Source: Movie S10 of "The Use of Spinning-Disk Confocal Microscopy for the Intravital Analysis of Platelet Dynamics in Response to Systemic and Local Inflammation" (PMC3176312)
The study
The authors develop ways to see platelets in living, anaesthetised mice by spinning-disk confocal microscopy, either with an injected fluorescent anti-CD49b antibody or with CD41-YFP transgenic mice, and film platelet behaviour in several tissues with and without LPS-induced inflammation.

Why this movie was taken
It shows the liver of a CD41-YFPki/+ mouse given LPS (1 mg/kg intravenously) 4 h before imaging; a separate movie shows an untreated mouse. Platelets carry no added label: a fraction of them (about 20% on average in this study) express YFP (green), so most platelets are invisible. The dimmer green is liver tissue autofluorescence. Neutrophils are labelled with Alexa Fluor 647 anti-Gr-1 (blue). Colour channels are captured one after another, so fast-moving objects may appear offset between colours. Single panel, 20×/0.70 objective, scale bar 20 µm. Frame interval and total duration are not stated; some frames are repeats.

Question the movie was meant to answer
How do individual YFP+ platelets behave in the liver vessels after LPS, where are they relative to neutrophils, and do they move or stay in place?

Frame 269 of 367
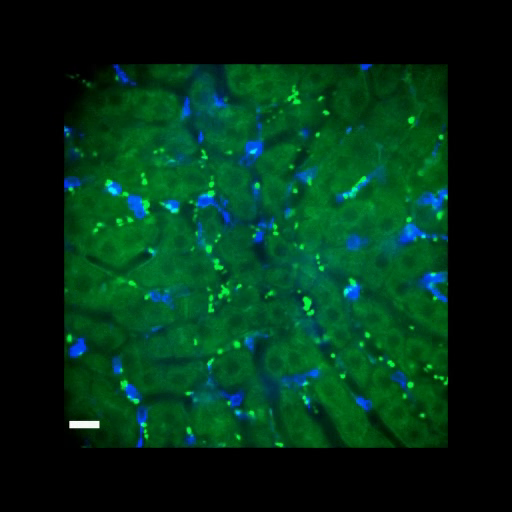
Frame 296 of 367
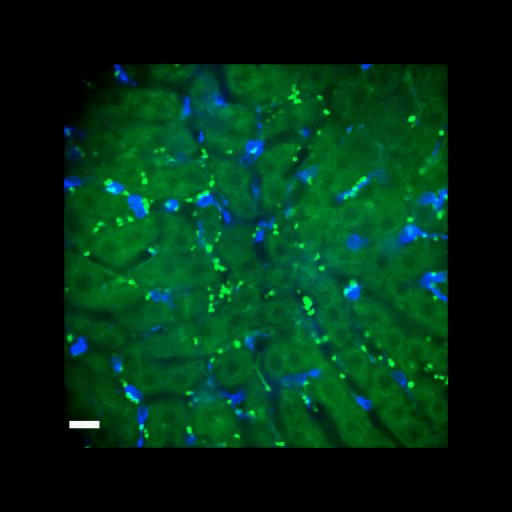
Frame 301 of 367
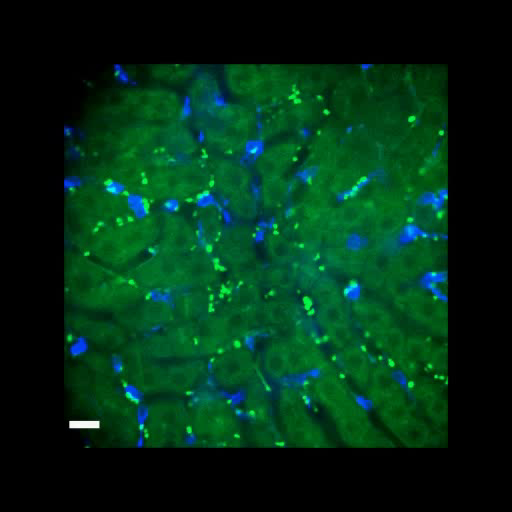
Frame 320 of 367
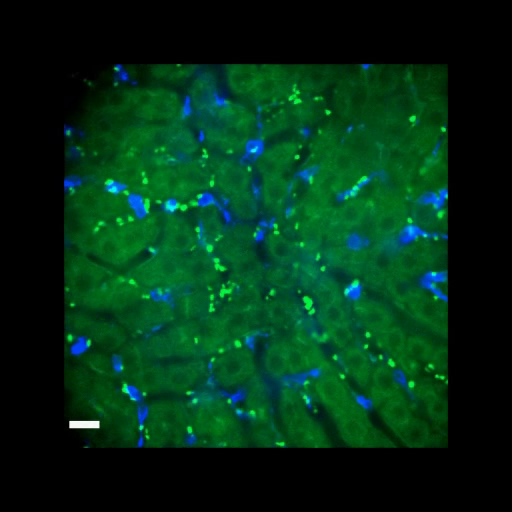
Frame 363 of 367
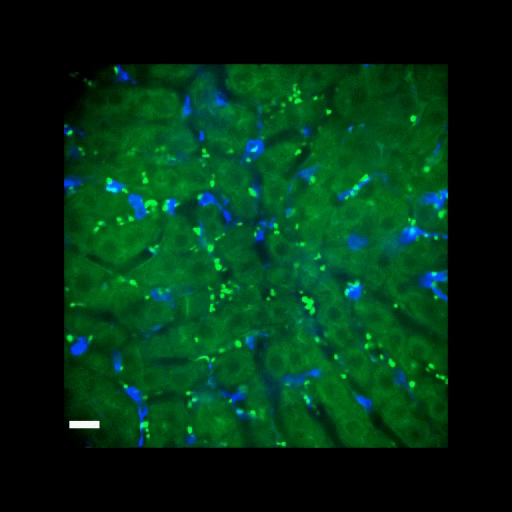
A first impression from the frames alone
A platelet group is passed along three nearly stationary neutrophils. Seen: YFP+ platelets leave the hooked cell's upper side, form a bridge to the next neutrophil by 320-331, span the next gap at 342, and pile against the third at 352-363 while the first gap clears. Inference: the order and the emptying behind suggest one cohort released and recaptured, with neutrophils acting as successive brakes. Individuals cannot be followed, so a wave of new arrivals remains possible.

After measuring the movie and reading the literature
A platelet clump moves along three white cells
Once in this movie of an endotoxin-treated mouse liver, a bright clump of platelets left one white blood cell, moved slowly over a second, and came to rest between the second and a third; whether the same platelets made the whole trip cannot be seen.

First, what could not be tested: individual platelets cannot be followed, about 80% carry no label, flow was not measured, and there is one event in one row of three neutrophils in one movie.

After endotoxin, neutrophils lodge in liver sinusoids and platelets gather on them. Late in Movie S10 a group of YFP+ platelets appears to be passed along three of them. The sequence itself is there. The movie has about 62 exposures, most shown six times, and the event covers about eleven. A patch that sat on the hooked neutrophil from about frame 199 starts to move at frames 295-301. The kymograph shows a continuous band from it through the first gap, over the rounded cell and into the second gap. The largest blob moves about 32 µm while the outer cells stay fixed and the middle one shifts about 1 µm. Peaks follow in order: first gap at frame 319, middle cell at 331, second gap at 349. The moving-line score on this path exceeded all 300 shuffles (p = 0.003), but the path was picked afterwards and the null is lenient.

Several measurements go against the simple handover. Chain signal rises 54% and falls back, so the group is not a closed cohort; other platelets enter upstream. The third cell's own edge shows no lasting gain: the pile lies in the gap beside it, and part stays on the middle cell's downstream edge. The middle cell ends with less signal than before, so its own platelets may have moved too. No stop on its body is resolved, but merging with platelets already there limits that measurement. A generic blob tracker found one track in the real movie and also in 4 of 8 shuffled ones, so that count is not evidence.

None of the four other movies tested gave a confirmed three-cell passage; S5 tracks remain unchecked, and the untreated movie has few neutrophils.

I favour one loose cluster with additions (about 0.65) over successive new arrivals (about 0.22). Cause is untested: flow, adhesion and an unseen carrier cell all remain possible.

The source paper describes aggregates growing, sloughing off, flowing over neutrophils and bridging two of them, without linking these steps. The nearest study opened saw platelets slide to the downstream face of artificial bumps, rope down and attach to downstream bumps. What remains new is a single liver example. Photoconverting a clump with all platelets labelled would settle whether the same platelets arrive.

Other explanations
1. Wave of new arrivals captured one site after another: for, total YFP rises and upstream platelets are seen; against, A empties, the band is continuous, blobs overlap. About 0.22 as the main explanation; some contribution is very likely.
2. Platelets carried on an unseen Gr-1-negative cell: no blue cell travels in the kymograph, but unlabelled cells are invisible. About 0.08; not excluded.
3. Focus or drift: A, C and neighbouring platelets stay fixed while the band moves 32 µm. About 0.03 for the motion; focus may explain part of the rise and fall of intensity.
4. Codec interpolation: the event spans about 10 different exposures. About 0.02.

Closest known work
PMC6828708 (opened, passages), nearest: LPS cremaster venules and neutrophil-sized bumps under flow; on bumps, platelets move to the downstream face, form tethers, 'rope down' in the stream and 'were also observed to adhere to downstream bumps'. Same capture, slide and recapture; differs in being artificial bumps over minutes with tethered platelets. Left as new: one in vivo liver-sinusoid example beside real neutrophils.
PMC3176312 (source, opened, passages): same tissue and stimulus, gives growth, tearing off, flow over a neutrophil and two-cell bridges, not the linked sequence.
PMC7918512 (opened, passages): endotoxemic mouse liver, platelet aggregates on neutrophils counted; no passage between cells in what I read.
PMC1550823 (opened, passages): septic rat liver, rolling and sticking platelets; no cell-to-cell passage in what I read.

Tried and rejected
Strict conservation of YFP: fails. Lasting gain on C's own edge: not found. My earlier claim that B does not brake at all: narrowed, since part of the group stays on B's downstream edge. Blob-track count as evidence: rejected, because 4 of 8 shuffled runs also gave one track. At looser settings main gives 10 and 19 travelling tracks, not checked one by one. S7 pair near (220,166)-(265,169): platelets stay in the gap for many exposures. One tracker run returned no output and was rerun.

